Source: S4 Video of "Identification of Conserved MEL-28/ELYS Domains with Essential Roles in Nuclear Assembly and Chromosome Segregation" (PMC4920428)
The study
The authors alter or delete parts of MEL-28, a nuclear pore protein, fuse the altered versions to GFP, and follow their localization and function in live C. elegans embryos, with parallel work on human ELYS in cultured cells.

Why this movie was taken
It tests loop2, a conserved surface loop on the N-terminal β-propeller. Both embryos express full-length MEL-28 with five amino-acid substitutions in loop2, fused to GFP (MEL-28loop2mut::GFP). Top: heterozygous mel-28/+ control, which also has normal MEL-28. Bottom: homozygous mel-28(t1684), a strong loss-of-function background. Left panels: GFP fluorescence (white), reporting the mutant protein itself; there is no separate DNA or membrane marker. Right panels: matching transmitted-light (apparently DIC) views. Confocal maximum projections of 7 focal planes, every 15 s for 35 min; 141 frames. No clock or scale bar is visible in the supplied frames. The top panels are black in the last frame.

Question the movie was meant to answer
Where does the loop2-mutant protein go over time, and how do pronuclei, nuclei and cell divisions behave with and without normal MEL-28?

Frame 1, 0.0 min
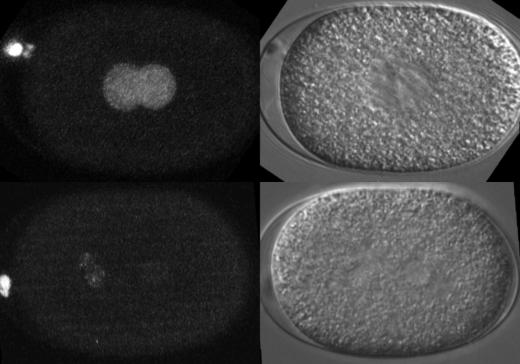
These are two one-cell C. elegans embryos, each inside its eggshell. After fertilization, envelopes studded with nuclear pores form around the maternal and paternal chromatin, and the pronuclei swell by importing protein, meet, and enter the first mitosis. In earlier work, MEL-28/ELYS binds chromatin and recruits other nucleoporins, starting pore assembly as envelopes reform. The experiment asks whether MEL-28 with a mutated loop2 still reaches the right places and can do this job without the normal protein.

In the heterozygous control, two large pronuclei are already pressed together near the cell centre. They are filled with MEL-28loop2mut::GFP well above the cytoplasmic level, so they have grown and retain the protein. The signal is mostly diffuse with no distinct rim, which fits prophase: normal MEL-28 has already left the envelope by the time the pronuclei meet [PMC10355831].

In the homozygote, the mutant protein gathers in two faint, patchy clusters toward the polar-body end, presumably anterior, and in a still fainter round disc nearer the posterior. The clusters are probably maternal chromatin in two pieces, and the disc is probably a small paternal pronucleus, about half the diameter of a control pronucleus. The parental chromatin lies apart and transmitted light shows no large clear pronuclei. The mutant protein alone therefore seems not to support normal pronuclear growth or meeting, though the embryos may differ in stage. The intense signal at the anterior edge of each embryo is probably polar-body material.

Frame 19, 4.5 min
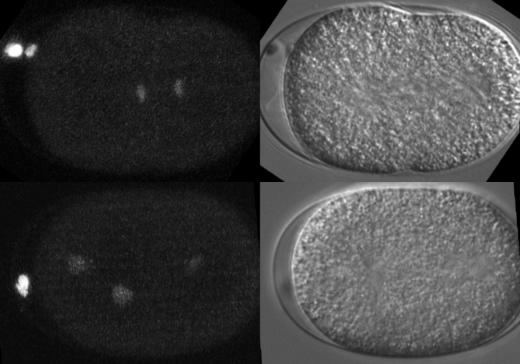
The control completes chromosome alignment and segregation within this interval. Its joined pronuclei round into one mass, then the nucleoplasmic pool of MEL-28loop2mut::GFP disperses as the envelopes become permeable. The remaining protein concentrates on a metaphase plate, which splits into two parallel sets by 3.5 min; a furrow indents the cortex by 4.5 min. Normal MEL-28 moves to the kinetochores as chromosomes condense [PMC10355831], so loop2 seems dispensable for this loading, at least with normal protein present.

The homozygote never forms a single plate. Its two anterior clusters move apart, and the faint posterior disc moves farther posteriorly, keeps its round outline until about 2.5 min, then shrinks into a compact, brighter cluster by 3-4 min. The paternal pronucleus has thus probably lost its envelope and condensed its chromosomes alone. Clear zones, probably spindle-pole asters, separate along the long axis, one near the anterior clusters and one just beyond the posterior cluster. Poles therefore separate without gathering the parental chromatin onto one spindle; in earlier work, loss of mel-28 also leaves chromosomes unable to congress [PMC3887534]. The three clusters stay lumpy and compact, like condensed chromatin, and no furrow is evident.

The posterior pronucleus breaks down within about a minute of the control's, so the stages are similar, and the lack of large pronuclei at 0 min probably reflects failed growth.

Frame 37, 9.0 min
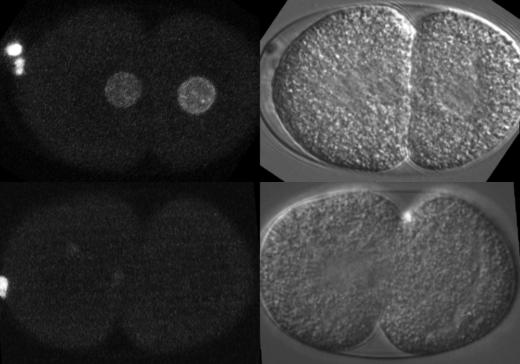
In the control, both daughters complete cytokinesis and rebuild import-competent nuclei. The furrow has crossed the cell by about 6 min, and the segregated chromatin then rounds and swells into large nuclei by 9 min. MEL-28loop2mut::GFP fills both, with a rim around the posterior (P1) nucleus by 8.2 min, so the mutant protein can probably join the reforming envelope when normal MEL-28 is present. The dimmer anterior (AB) nucleus may simply lie off focus.

In the homozygote, the posterior cluster stretches at times across the long axis at 5.0-6.5 min, perhaps as its chromosomes try to align near their own pole, but no separating sets appear. All three clusters then shrink and fade instead of expanding, while a furrow starts near 7.5 min, about 3 min after the control's, and is deep by 9 min. Two faint remnants lie in the anterior half, one near the cleavage plane; the posterior one is lost from view. The pieces are thus shared out whole between the daughters, presumably maternal chromatin to AB and paternal to P1. Cortical and spindle cues still drive cleavage without orderly segregation or visible nuclear rebuilding, though a shift in view may add to the dimming.

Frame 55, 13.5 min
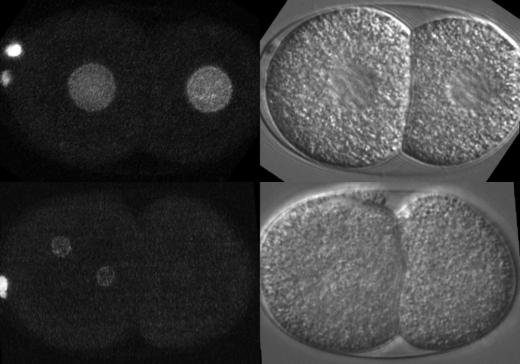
In the control, both interphase nuclei keep importing and expanding: the AB nucleus roughly doubles in volume, the P1 nucleus grows less, and both move from the cleavage plane toward their cell centres. MEL-28loop2mut::GFP fills them, with a P1 rim still visible, so normal MEL-28 probably supplies the pore function that the mutant protein lacks or supports poorly.

The homozygote completes its furrow, and both visible chromatin remnants stay in AB. P1 shows no distinct nucleus, only a trace of signal near its centre from about 13 min, at the limit of detection, so its nucleus may be very dim or out of focus. In AB, the remnants nearly vanish and then become small round nuclei, the more anterior by 12 min and the other by 12.8 min, with some signal at their edges. The mutant protein can thus apparently reach an envelope without normal MEL-28. Rebuilding is slow and weak, however: round nuclei appear 4-5 min after furrow onset, against about 2 min in the control, and they are still less than half the control's diameter, probably because few working pores limit import. Each AB nucleus forms from one whole cluster, so the pieces scattered in the zygote become separate nuclei.

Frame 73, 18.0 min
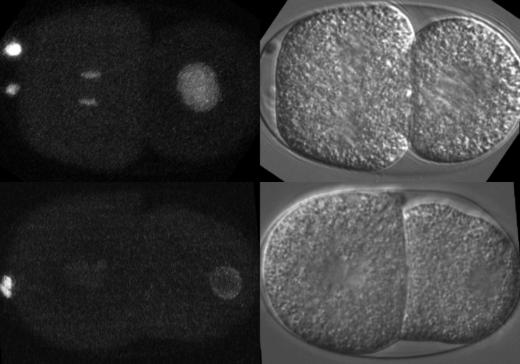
In the control, AB enters and largely completes chromosome segregation while P1 lags, the normal asynchrony of these sisters. From 15.8 min the AB nucleus contracts as its nucleoplasmic MEL-28loop2mut::GFP pool is lost. By 18.0 min the retained protein marks two parallel chromosome sets separating across the long axis, while AB broadens in the same direction. P1's nucleus becomes oval only at 18.0 min, probably as it starts mitosis. This second division again shows mutant protein loading onto chromosomes.

In the homozygote, both AB nuclei draw together, dim from 15.3 min and by 15.8 min are a weak, irregular haze beside a central clear zone. AB has probably entered mitosis, because MEL-28 normally leaves the envelope early in prophase [PMC10355831], although leakage from fragile nuclei could look similar; no plate or furrow is visible.

P1 contains a nucleus that was dimmer and later to appear than AB's: a faint disc at 14.0 min becomes a distinct ring by 17.2 min and moves posteriorly. By 18.0 min it is about two-thirds the diameter of the control's P1 nucleus at its largest. Its rim exceeds its interior, so the mutant protein can reach an envelope while little accumulates inside, consistent with weak import.

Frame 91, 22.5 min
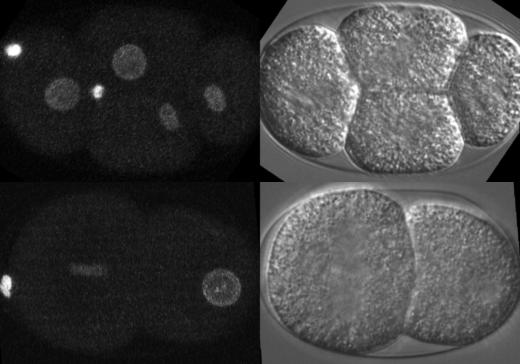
In the control, both second divisions finish, giving the four-cell embryo. AB cleaves by 19.5 min into skewed daughters, ABa and ABp. P1 forms a plate by about 19 min, begins separating its chromosomes at 19.8 min and divides into EMS and P2 by 21.8 min. MEL-28loop2mut::GFP stays on the segregating chromosomes, then fills the ABa and ABp nuclei, which swell and show rims, while the EMS and P2 nuclei are still small ovals, just rebuilding.

In the homozygote, AB's chromatin haze gains one compact focus at 18.3-20 min, then finally condenses into one bar along the long axis by 21.8 min, flanked by clear zones that are probably spindle poles. This is probably a late metaphase plate on a transverse spindle, so chromosomes can congress with only mutant protein; if AB entered mitosis near 15.5 min, it took about 6 min to align, against about 2 min from entry to segregation in the control.

P1's nucleus stays intact, nearly doubling in volume as its rim brightens and internal spots appear, perhaps on condensing chromatin. Its continued growth suggests that import is slow rather than absent.

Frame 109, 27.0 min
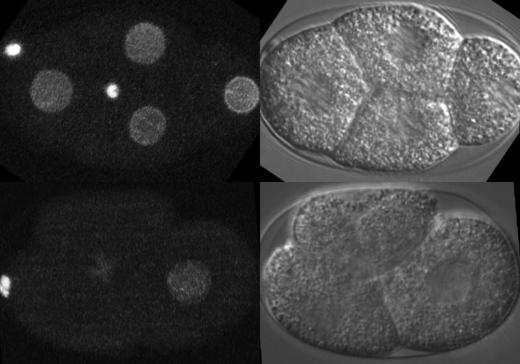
In the homozygote, AB cleaves without visibly separating its chromosomes. The metaphase-like bar of MEL-28loop2mut::GFP tilts, then collapses from 24.0 min into one dim, ragged patch, while a furrow cuts in from the anterior side and is deep by 24.8 min. The patch never resolves into two sets and remains near the cleavage plane, with no nucleus detected in either daughter. Spindle and cortical signals therefore again drive cleavage despite failed segregation, probably leaving bridged or trapped chromatin; sister sets too dim to detect remain possible.

P1's nucleus moves to its cell centre and stands out as a clear area in transmitted light. It grows only slightly more, reaching nearly 90% of the diameter of the control's largest P1 nucleus by about 25 min, then stops. From 24.0 min its GFP rim fades into a diffuse interior signal. In wild-type zygotes MEL-28 leaves the envelope early in prophase, before the nucleus becomes permeable [PMC10355831], so P1 is probably approaching mitosis at last, though refocusing could contribute.

In the control, EMS and P2 nuclei round up and expand with distinct rims by 24.8 min, while ABa and ABp nuclei keep swelling. All four nuclei are thus rebuilt and import-competent, and the cells shift toward the usual diamond arrangement.

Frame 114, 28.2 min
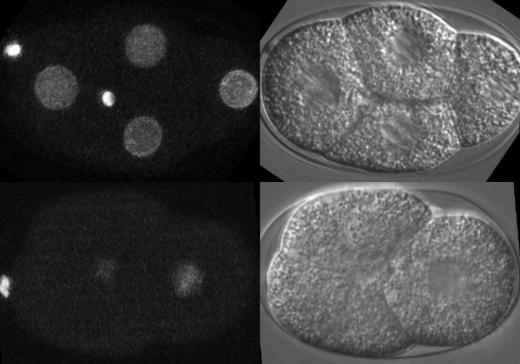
In the homozygote, P1 is now probably entering mitosis. Its diffuse nuclear disc loses its outline from 27.5 min, and MEL-28loop2mut::GFP gathers by 28.2 min into a smaller, brighter, lumpy mass, while the clear nuclear area loses its sharp edge in transmitted light. This fits envelope permeabilization followed by loading of the mutant protein onto condensing chromosomes, and it supports reading the rim loss at 27.0 min as pore disassembly. P1 follows AB's probable mitotic entry by nearly 12 min, against about 2 min in the control. Slow import or damaged DNA may have delayed P1; in other work, replication checkpoints hold back P1 more than AB.

AB's chromatin stays a dim patch near the cleavage plane, with no sign of two nuclei. The anterior notch becomes shallower, so the daughters may be flattening together or the furrow may be regressing.

The control's four nuclei remain in interphase, with EMS and P2 still enlarging slightly.

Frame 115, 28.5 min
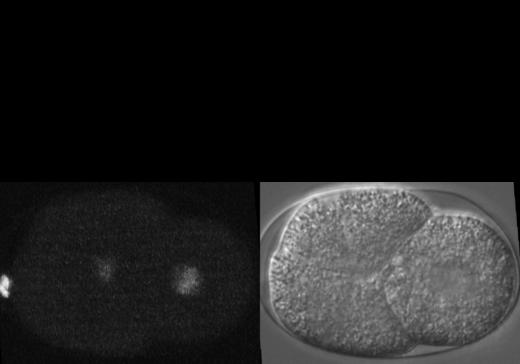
In the homozygote, P1 probably continues into prometaphase. Its lumpy mass of MEL-28loop2mut::GFP becomes slightly rounder and more compact, while the clear nuclear area in transmitted light stays poorly outlined. Both fit mutant protein held on condensing chromosomes after the envelope has become permeable, though a change this small in about 15 s could be partly noise. There is no plate or separation yet, so whether P1 can align its chromosomes is still open.

AB's chromatin remains one dim patch near the cleavage plane. A faint boundary still runs inward from the junction with P1 between AB's two halves, which slightly favours daughters flattening together over furrow regression, but it cannot be followed all the way across.

The control's recording ends here, so the blank panels say nothing about its cells; its four nuclei were last seen intact in interphase. From now on, the homozygote's P1 has no side-by-side control.

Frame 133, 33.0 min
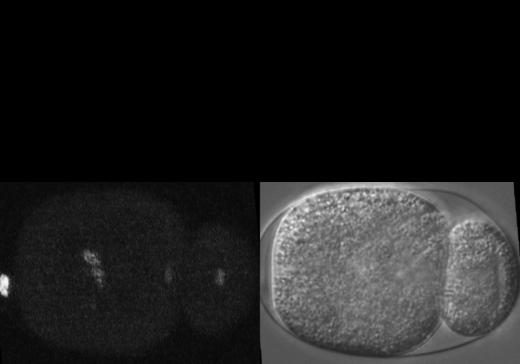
In the homozygote, P1 aligns and segregates its chromosomes with only the mutant protein. MEL-28loop2mut::GFP compacts into a transverse plate by 29.2 min, which splits into two clean parallel sets at 30.3 min. The furrow starts near 30.8 min, is deep by 31.5 min and cuts off a small posterior P2. P1's larger, better-built nucleus probably allowed this, so loop2 is not needed for loading onto chromosomes or for one orderly anaphase. Both sets are still narrow and faint at 33.0 min, with no swelling nuclei yet.

The EMS-side set lies in a large rounded mass together with AB's chromatin. The AB-P1 boundary fades from about 30.0 min, but a faint arc between AB and EMS returns by 31.8 min, so the cells probably remain separate with their membranes out of focus.

AB's chromatin brightens from about 29 min and by 31.0-31.3 min resolves into two joined lobes, each with a small ring of mutant protein. These are probably tiny, misshapen nuclei rebuilt on the unseparated chromatin, one toward each daughter, so some envelope assembly follows even a failed segregation. By 33.0 min the rings have filled in and the lobes have drawn into a lumpy strand, perhaps as they condense again.

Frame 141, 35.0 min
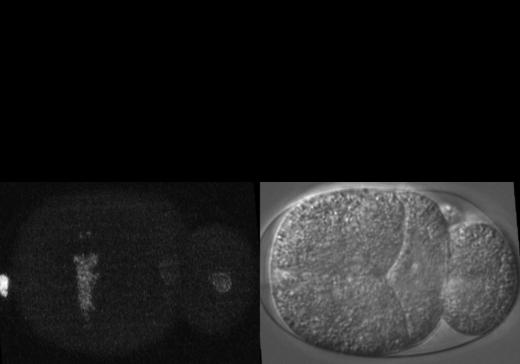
In the homozygote, P2 rebuilds an envelope with only mutant protein. Its chromosome set rounds by 33.8 min and becomes a small ring of MEL-28loop2mut::GFP by 34.8 min, so loop2 is not strictly needed for rim localization. The EMS set broadens into a dim haze without a clear rim, perhaps because it is rebuilding more poorly or lies off focus.

The AB-EMS boundary sharpens from 33.8 min, and by 34.8 min it meets a line between AB's two halves at a three-way junction. AB's cleavage has therefore held, despite the chromatin left in its path.

AB's chromatin condenses further: one end becomes a bright, compact ball by 33.5 min, trailing strands that fork near 34.0 min. It then broadens and stretches into a transverse bar that appears to cross the ABa-ABp boundary, with faint specks beyond both ends at 34.3-34.8 min. This fits chromatin trapped in cleavage, condensed again and pulled by spindle forces in both daughters; the specks may be chromosome fragments or protein near spindle poles. It changes while P2 is rebuilding a nucleus, so AB's daughters are probably entering mitosis on their own schedule.

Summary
MEL-28 starts nuclear pore assembly on chromatin, so nuclei can import protein, grow and prepare chromosomes for division. In the control, MEL-28loop2mut::GFP cycles with the nucleus: it fills the pronuclei (0 min), marks the dividing chromosomes (by 3.5 min), and refills large daughter nuclei (9–13.5 min). AB and P1 divide about 2 min apart, leaving four import-competent nuclei by 24.8 min; recording ends near 28 min.

In the homozygote, two anterior clusters, probably maternal, and one small posterior pronucleus, probably paternal, stay apart and never form a single first-division plate. The zygote still starts to cleave near 7.5 min, about 3 min after the control. AB receives two small nuclei and P1 one, faint at 14 min and a distinct ring by 17.2 min. AB probably enters mitosis near 15.5 min, forms a bar-like plate by 21.8 min, then cleaves from 24 min without visible segregation. P1's nucleus reaches nearly 90% of the control's diameter, and its chromosomes align at 29.2 min and separate at 30.3 min. AB's chromatin forms two small joined rings near 31 min and then stretches into a bar by 35.0 min, probably in another mitosis, while P2 rebuilds a small ringed nucleus.

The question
The movie answers the localization part fairly clearly and the function part only partly. The mutant protein reaches chromosomes and nuclear rims even in the homozygote (rims at 13.5, 22.5 and 35.0 min; plate at 22.5 min). With normal MEL-28, pronuclei, nuclei and divisions look orderly (0–22.5 min). Without it, pronuclei are small and unjoined, nuclei start small and dim, the first two segregations fail and divisions lag, although P1 later divides cleanly. Loop2 therefore seems needed for MEL-28's nuclear assembly function more than for its targeting. The limits are one embryo per genotype, no matched rescue by unmutated MEL-28::GFP, no untransformed homozygote, and no direct pore, DNA or import marker.

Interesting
1. P1's nucleus grows well and divides cleanly, while AB's two nuclei stay small and fail. P1's nucleus probably holds paternal chromatin and AB's the scattered maternal pieces, so origin, ploidy or a longer interphase could matter. A companion movie of another mel-28 homozygote, carrying a truncated MEL-28, shows a similar AB–P1 difference after an ordinary first anaphase, which argues against parental origin alone. Confidence is moderate for the difference, low for the cause. Image histone, a nucleoporin and an import reporter together, and lengthen AB's interphase.

2. P1 lags AB by about 12 min at apparent mitotic entry and nearly 7 min at furrowing, against about 2 min in the control. Unreplicated DNA might hold P1 back, since the replication checkpoint delays P1 more than AB [PMC5058509], or slow import might delay mitotic regulators. Confidence is moderate, because AB's entry time is inferred and its mitosis is prolonged. Deplete ATL-1 or CHK-1 and see whether the delay shortens.

3. AB cleaves across unseparated chromatin, which then forms small ring-like lobes, condenses and stretches. Envelope assembly and the cell cycle may continue after failed segregation, without a well-built nucleus. Confidence is low to moderate, since the rings are tiny and DNA is not marked. Add histone, tubulin and membrane markers in full-depth stacks.

